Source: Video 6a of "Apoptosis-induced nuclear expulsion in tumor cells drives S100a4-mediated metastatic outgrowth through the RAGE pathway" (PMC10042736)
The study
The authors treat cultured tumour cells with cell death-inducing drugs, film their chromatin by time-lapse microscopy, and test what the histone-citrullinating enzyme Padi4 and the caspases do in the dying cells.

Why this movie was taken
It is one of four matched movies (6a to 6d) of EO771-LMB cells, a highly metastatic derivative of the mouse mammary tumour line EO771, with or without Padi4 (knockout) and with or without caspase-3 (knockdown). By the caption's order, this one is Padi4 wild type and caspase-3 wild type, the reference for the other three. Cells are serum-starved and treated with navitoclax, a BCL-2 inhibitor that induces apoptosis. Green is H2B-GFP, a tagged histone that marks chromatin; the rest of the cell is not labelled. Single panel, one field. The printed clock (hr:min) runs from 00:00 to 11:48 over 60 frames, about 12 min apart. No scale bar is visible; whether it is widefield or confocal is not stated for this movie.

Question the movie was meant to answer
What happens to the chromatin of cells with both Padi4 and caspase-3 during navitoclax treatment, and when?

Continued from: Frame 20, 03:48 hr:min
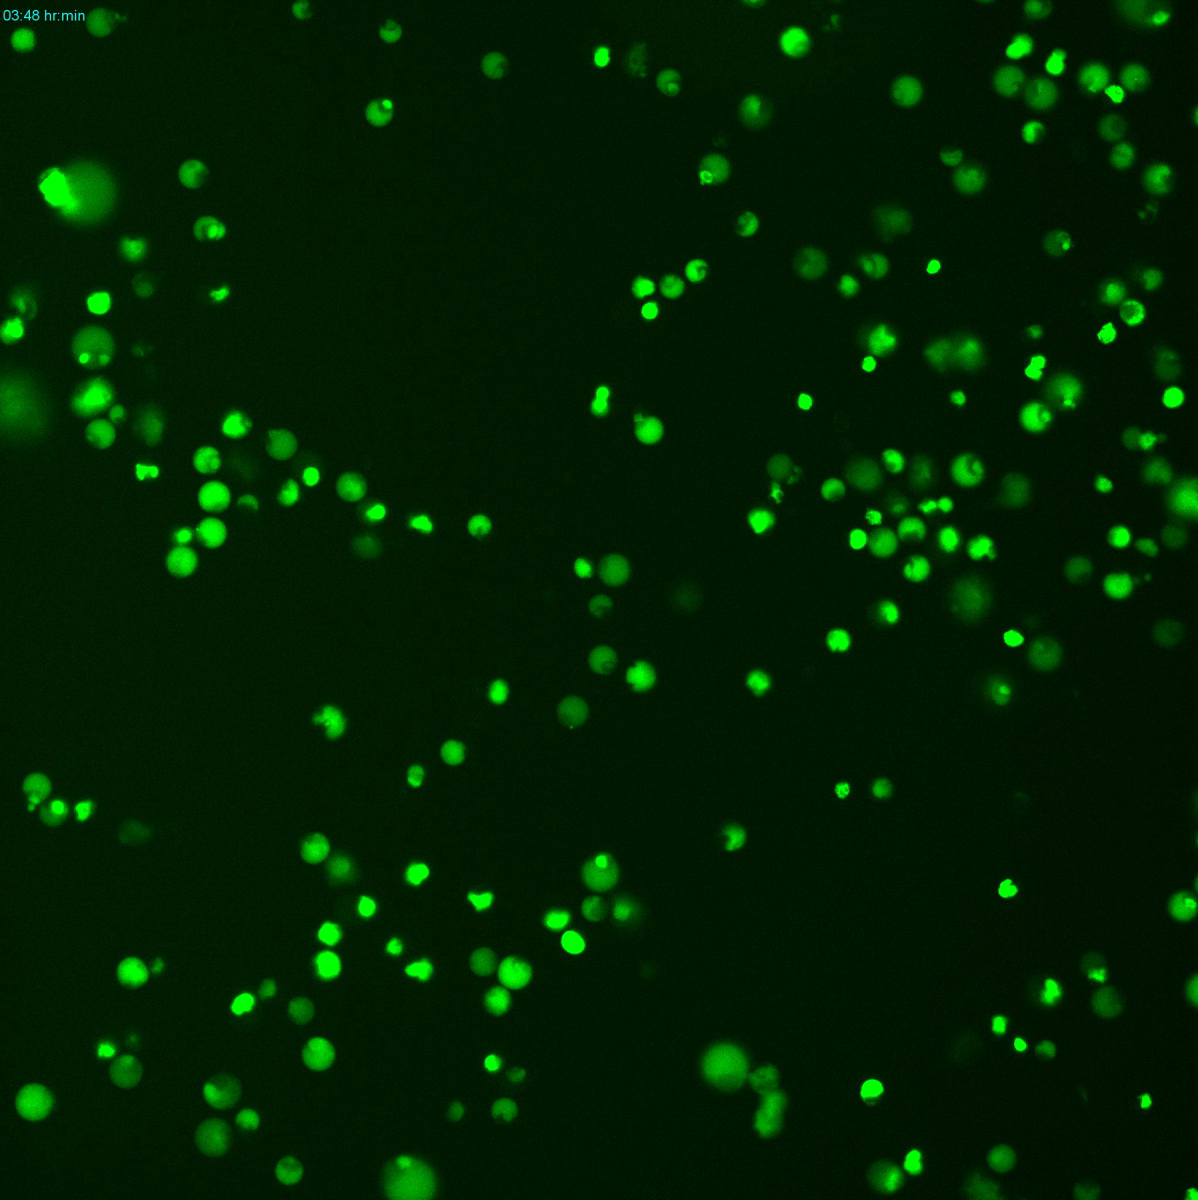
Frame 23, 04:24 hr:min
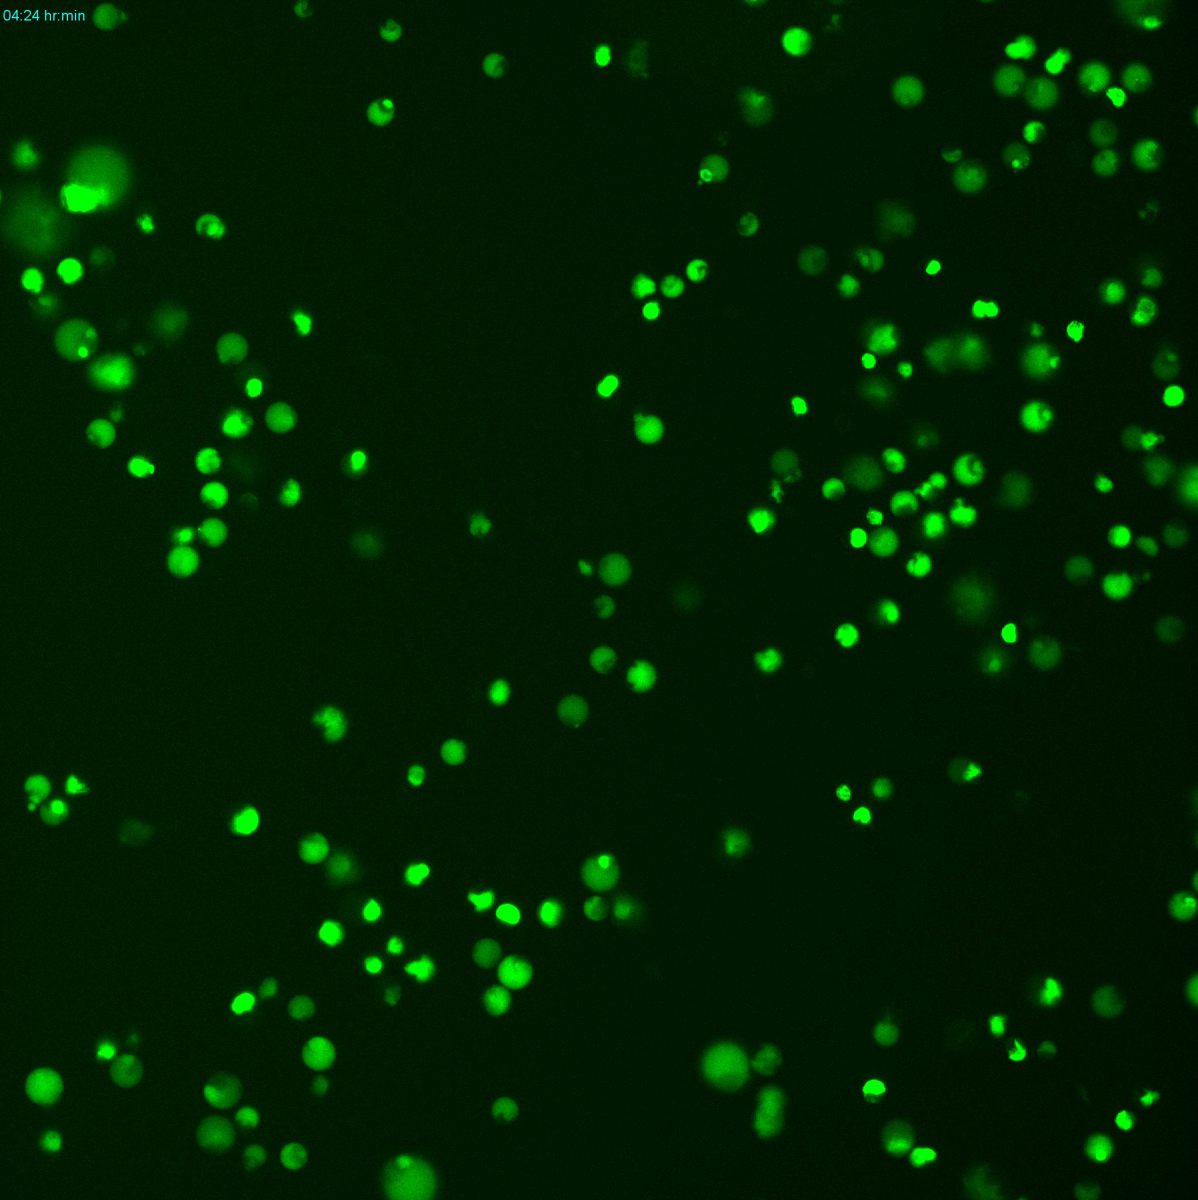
Loss of chromatin signal now dominates over new opening. An isolated cell right of the left cluster holds a bright, notched sphere until about 04:00, then by 04:12 is a smaller, dimmer, irregular remnant, fitting rupture with escape of H2B-GFP. Within the cluster, the thin crescent fades almost to nothing without turning back into view, which favours gradual histone loss over rotation. Two neighbouring opened spheres there also shrink modestly, so loss or compaction can be partial.

The left member of the centre pair, which had become smaller and brighter, is now a small, faint remnant; its apparent recondensation was therefore probably a stage in collapse rather than a stable return to packed chromatin. Its partner remains wide.

The three-lobed nucleus, compact for hours, becomes broader and rounder by 04:24 with one lobe left, probably a late, partial opening, though rolling is possible. The hazy body travels intact with nearby cells, further supporting floating material over freshly expelled chromatin.

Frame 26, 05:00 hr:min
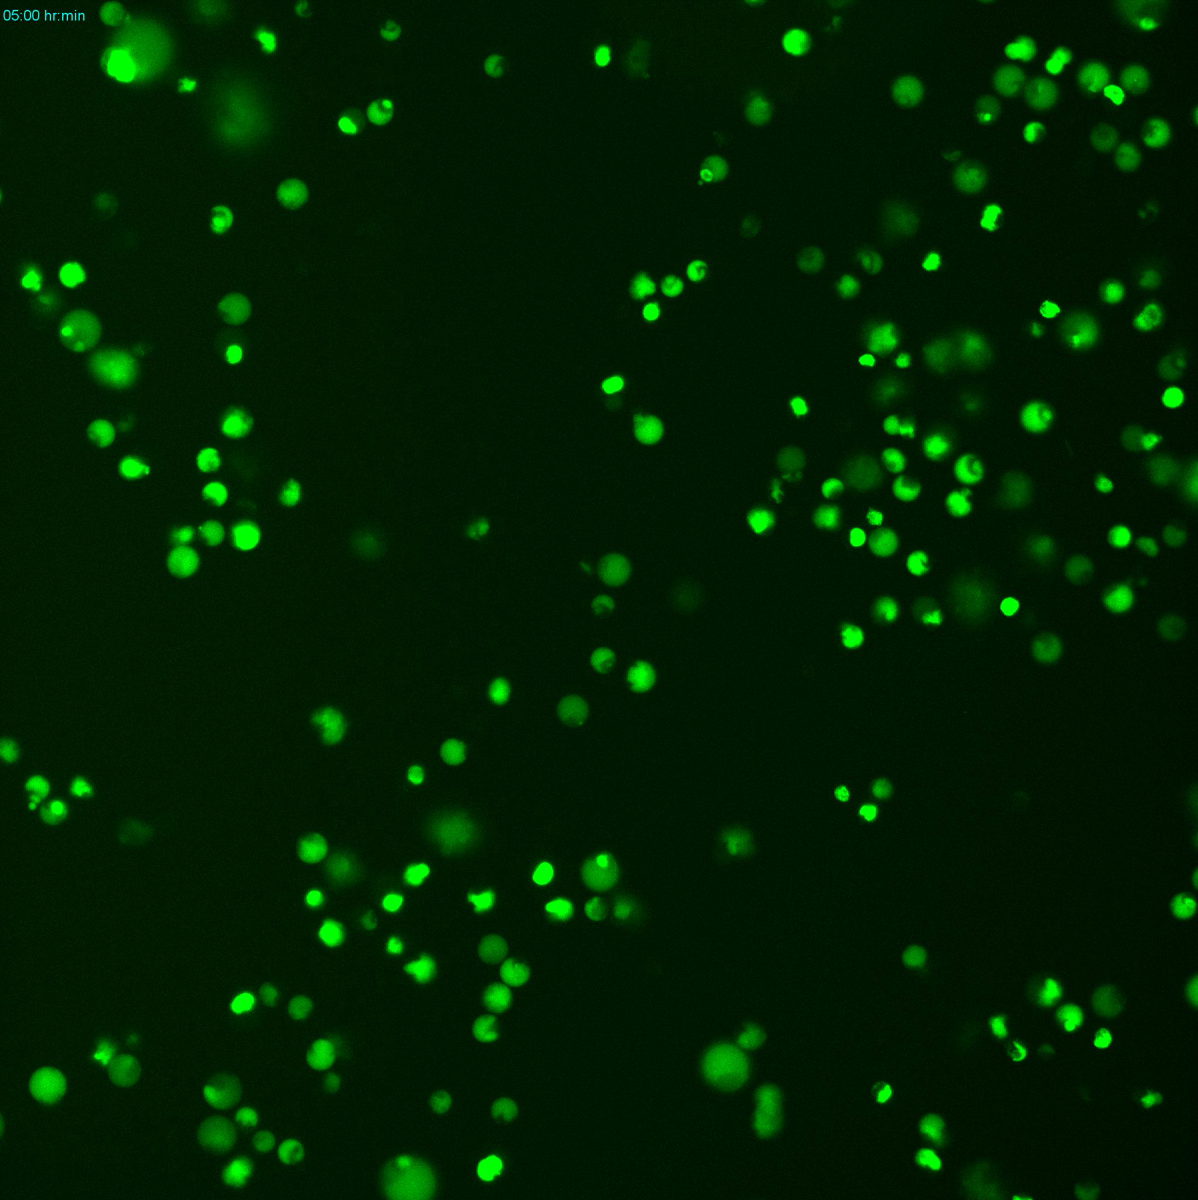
One opened cell now visibly pushes chromatin out through one side. At the lower edge of the lower centre-left group, a smooth, bright sphere is intact at 04:36; at 04:48 a soft fan of H2B-GFP extends from one flank and persists at 05:00, while the body narrows and keeps a sharp edge. Body and fan together still hold about 90% of the earlier signal, so material is displaced more than lost. This fits local membrane rupture with extrusion of loosened chromatin, as in neutrophils, where swelling chromatin breaks the membrane at one site (PMC6138659). A hazy floating body passes beside the cell at 04:48 and might have touched it, but the fan stays after it has gone.

Most other opened cells hold their chromatin. One sphere in the left cluster drifts upward by several diameters yet keeps its size and even brightness, so its contents still move as one enclosed or cohesive body. Two other cells there each keep a dense chromatin mass inside a faint, round body, so some histone has probably spread through the cell while a compact remainder resists opening. The former three-lobed nucleus keeps its broad shape and single lobe, slightly favouring partial opening over rolling.

Signal loss continues in scattered cells: a notched sphere right of centre dims strongly, and the collapsed member of the centre pair fades further while its partner stays wide. These cells show no fan or strand, fitting escape or degradation of dispersed H2B-GFP.

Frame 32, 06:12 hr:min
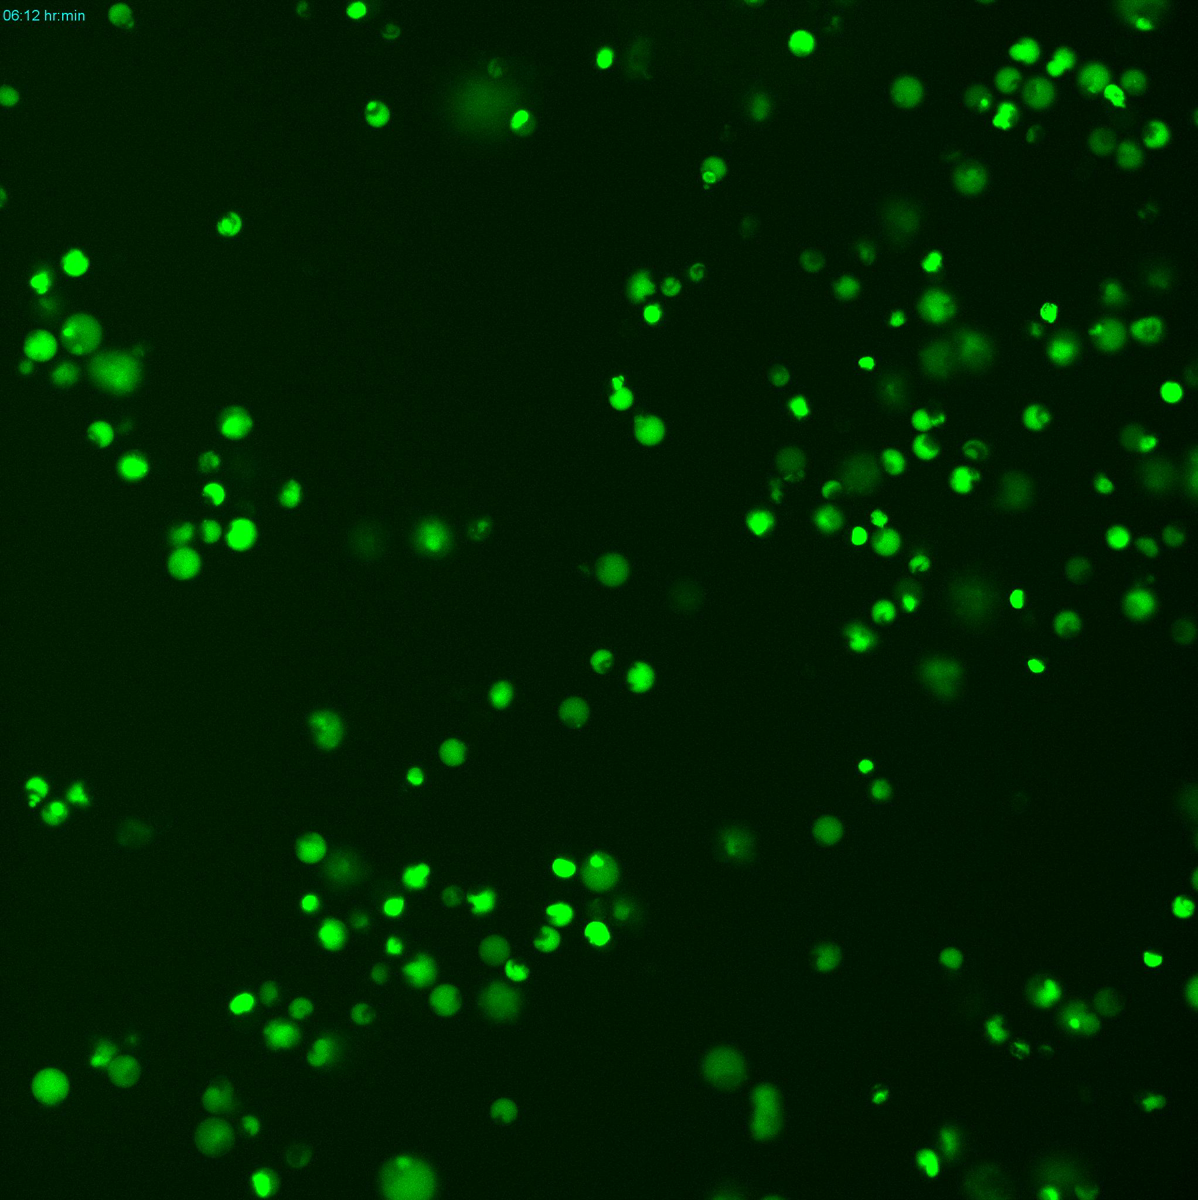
Chromatin leaves two opened cells outward in this interval, while other cells open or lose signal. In the lower centre-left group, a smooth sphere sharp at 05:24 grows a soft bulge on one side at 05:36. By 06:12 its whole outline is gone and a fuzzy mass about a quarter wider and only half as bright has replaced it. About 88% of the signal remains and touching neighbours stay sharp, so this is mainly chromatin expanding through a broken boundary, not lifting out of focus. At the lower edge of the group, the fan from the earlier sphere broadens while its body shrinks, so extrusion there takes more than an hour.

A dense lobed nucleus in the same group becomes broader and rounder between 05:24 and 05:36, so late first openings also occur. Beside the new cloud, a notched sphere shrinks by 05:48 to a small body with a bright rim. Loosely held histone has probably escaped, leaving a resistant residue. Other notched spheres, at upper centre and among the right-hand cells, also end as faint rings or crescents, fitting histone loss without a cloud.

The centre pair's wide member still holds, and its collapsed partner remains beside it as a very faint speck, so almost all of that cell's H2B-GFP has gone without the cell being carried away. Several compact nuclei and capped spheres persist, so death remains unsynchronised.

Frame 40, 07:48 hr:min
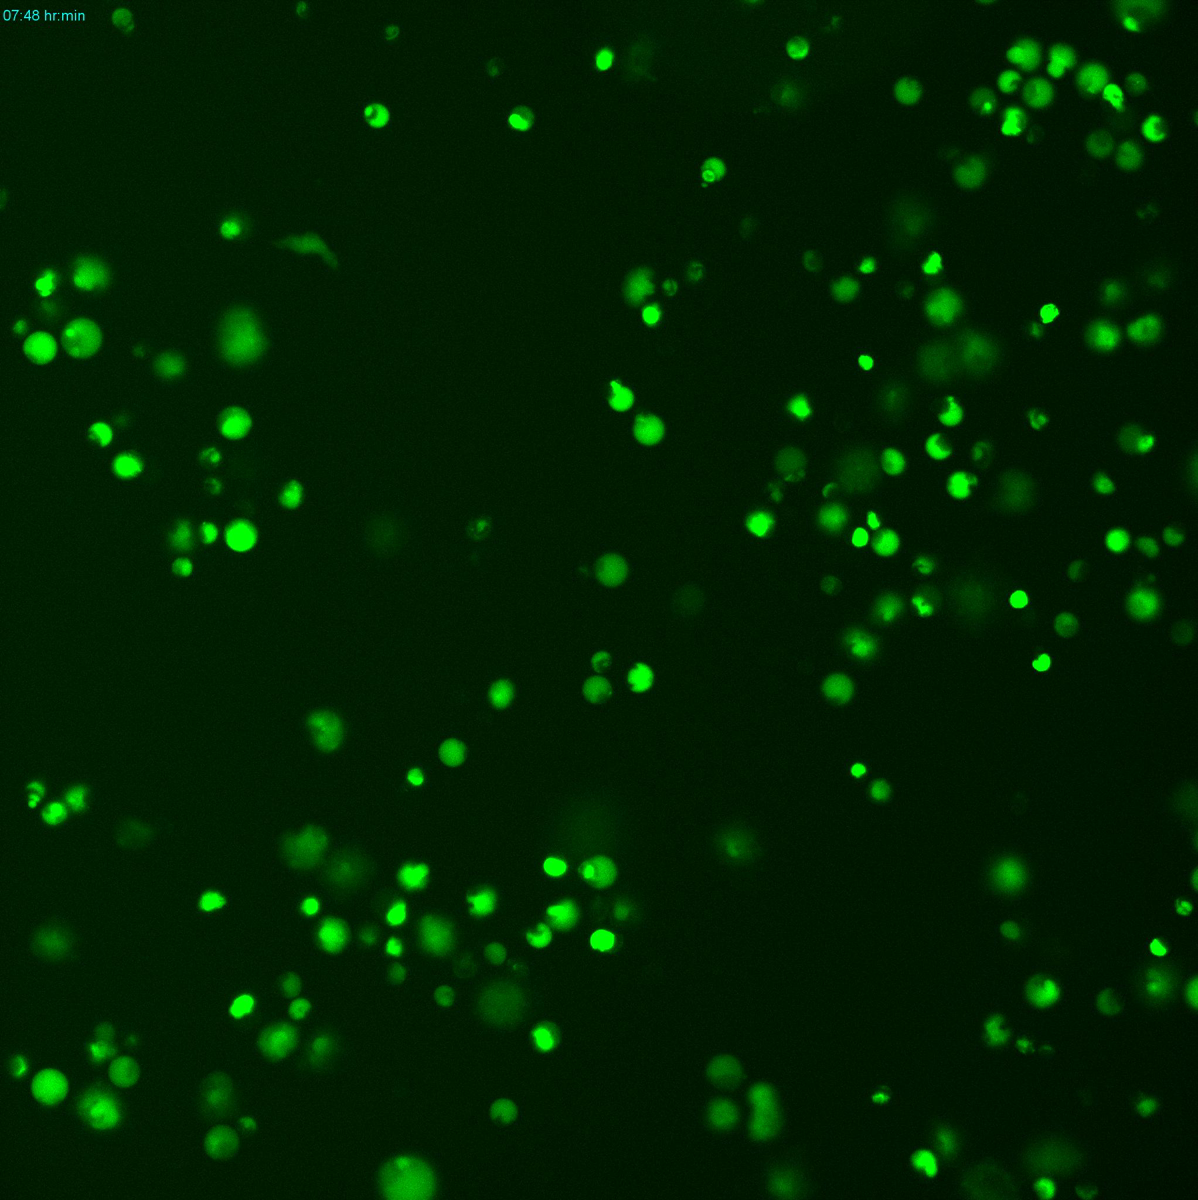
Opened cells continue to lose chromatin signal, and further cells spread outward. At the upper left of the lower centre-left group, a notched sphere that held its shape and signal until 07:12 is irregular at 07:24 and a wider, dimmer, lumpy mass by 07:36, with about 30% of its signal lost. Losing a smooth outline and histone together, beside neighbours that stay sharp, fits membrane rupture with chromatin swelling outward. Near the left edge, a compact bright cell bulges on one side at 06:24 and softens into a broad haze around a dense core by 07:48, a slower version of the same change.

Elsewhere, the remains shrink instead. The lowest sphere in the left cluster becomes a small body by about 07:12, while a dense crescent above it fades to a faint trace. A notched sphere among the right-hand cells also ends as a dim fragment, again fitting histone escape.

An elongated, histone-bearing sheet appears among the left-edge cells at 06:48, just as a large hazy body that covered the spot moves off. It stays beside the cells until 07:24, then drifts freely upward and away. It is probably expelled chromatin, but no parent cell is seen releasing it. The centre pair's wide member and several compact nuclei still hold.

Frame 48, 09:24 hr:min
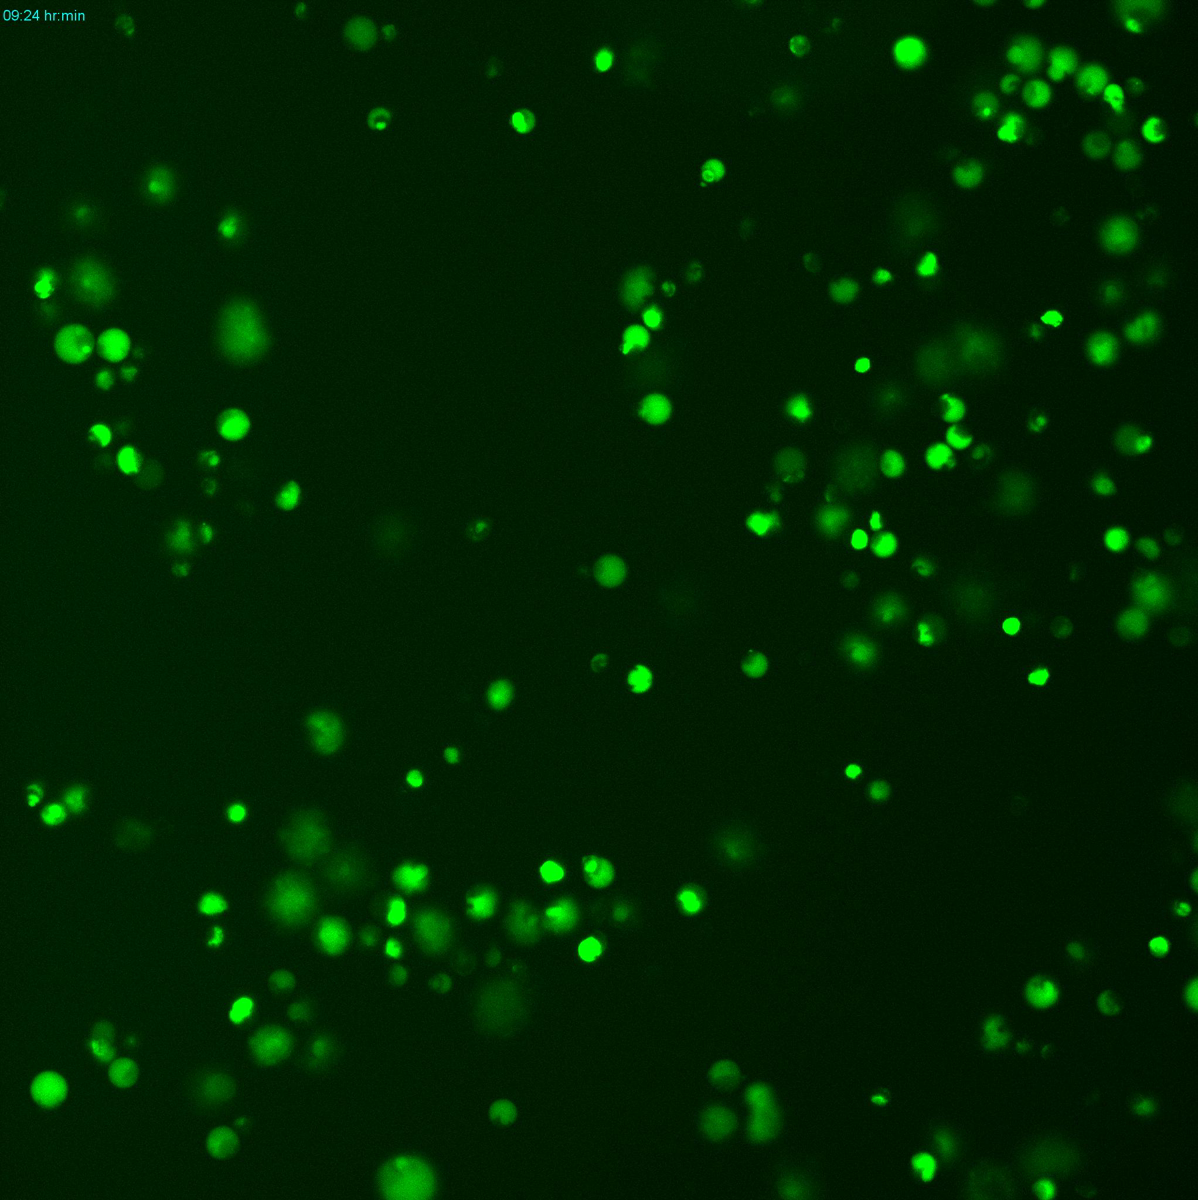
Signal loss from cells that had already opened is now the main change, and I see no clear new opening of a compact nucleus. Below the field centre, a wide, even sphere collapses to a small, faint body, while a notched one nearby fades to a thin crescent. At upper centre, a notched sphere becomes a dim ring, and several right-hand cells also dim. These endings again fit escape or breakdown of H2B-GFP, with a more resistant residue left behind.

Outward spreading also continues. In the lower centre-left group, a bright, deeply notched body with a sharp outline at 08:48 is by 09:00 a soft, uneven mass roughly twice as wide and half as bright. Change within one 12-min interval, next to cells that stay sharp, fits rupture followed by chromatin swelling. The earlier clouds in this group stay broad and fade slowly, so released or unconfined chromatin lingers in place rather than dispersing.

Loss is not inevitable on this timescale. A large, bright sphere leaves the left cluster and crosses to the upper right between 08:00 and 09:12 without shrinking or trailing strands, so its chromatin is still enclosed or cohesive. The centre pair's wide member also holds. Several compact nuclei remain dense, perhaps because calcium entry or Padi4 activation never reached threshold. The elongated sheet drifts out of view by 08:24, leaving its origin unresolved.

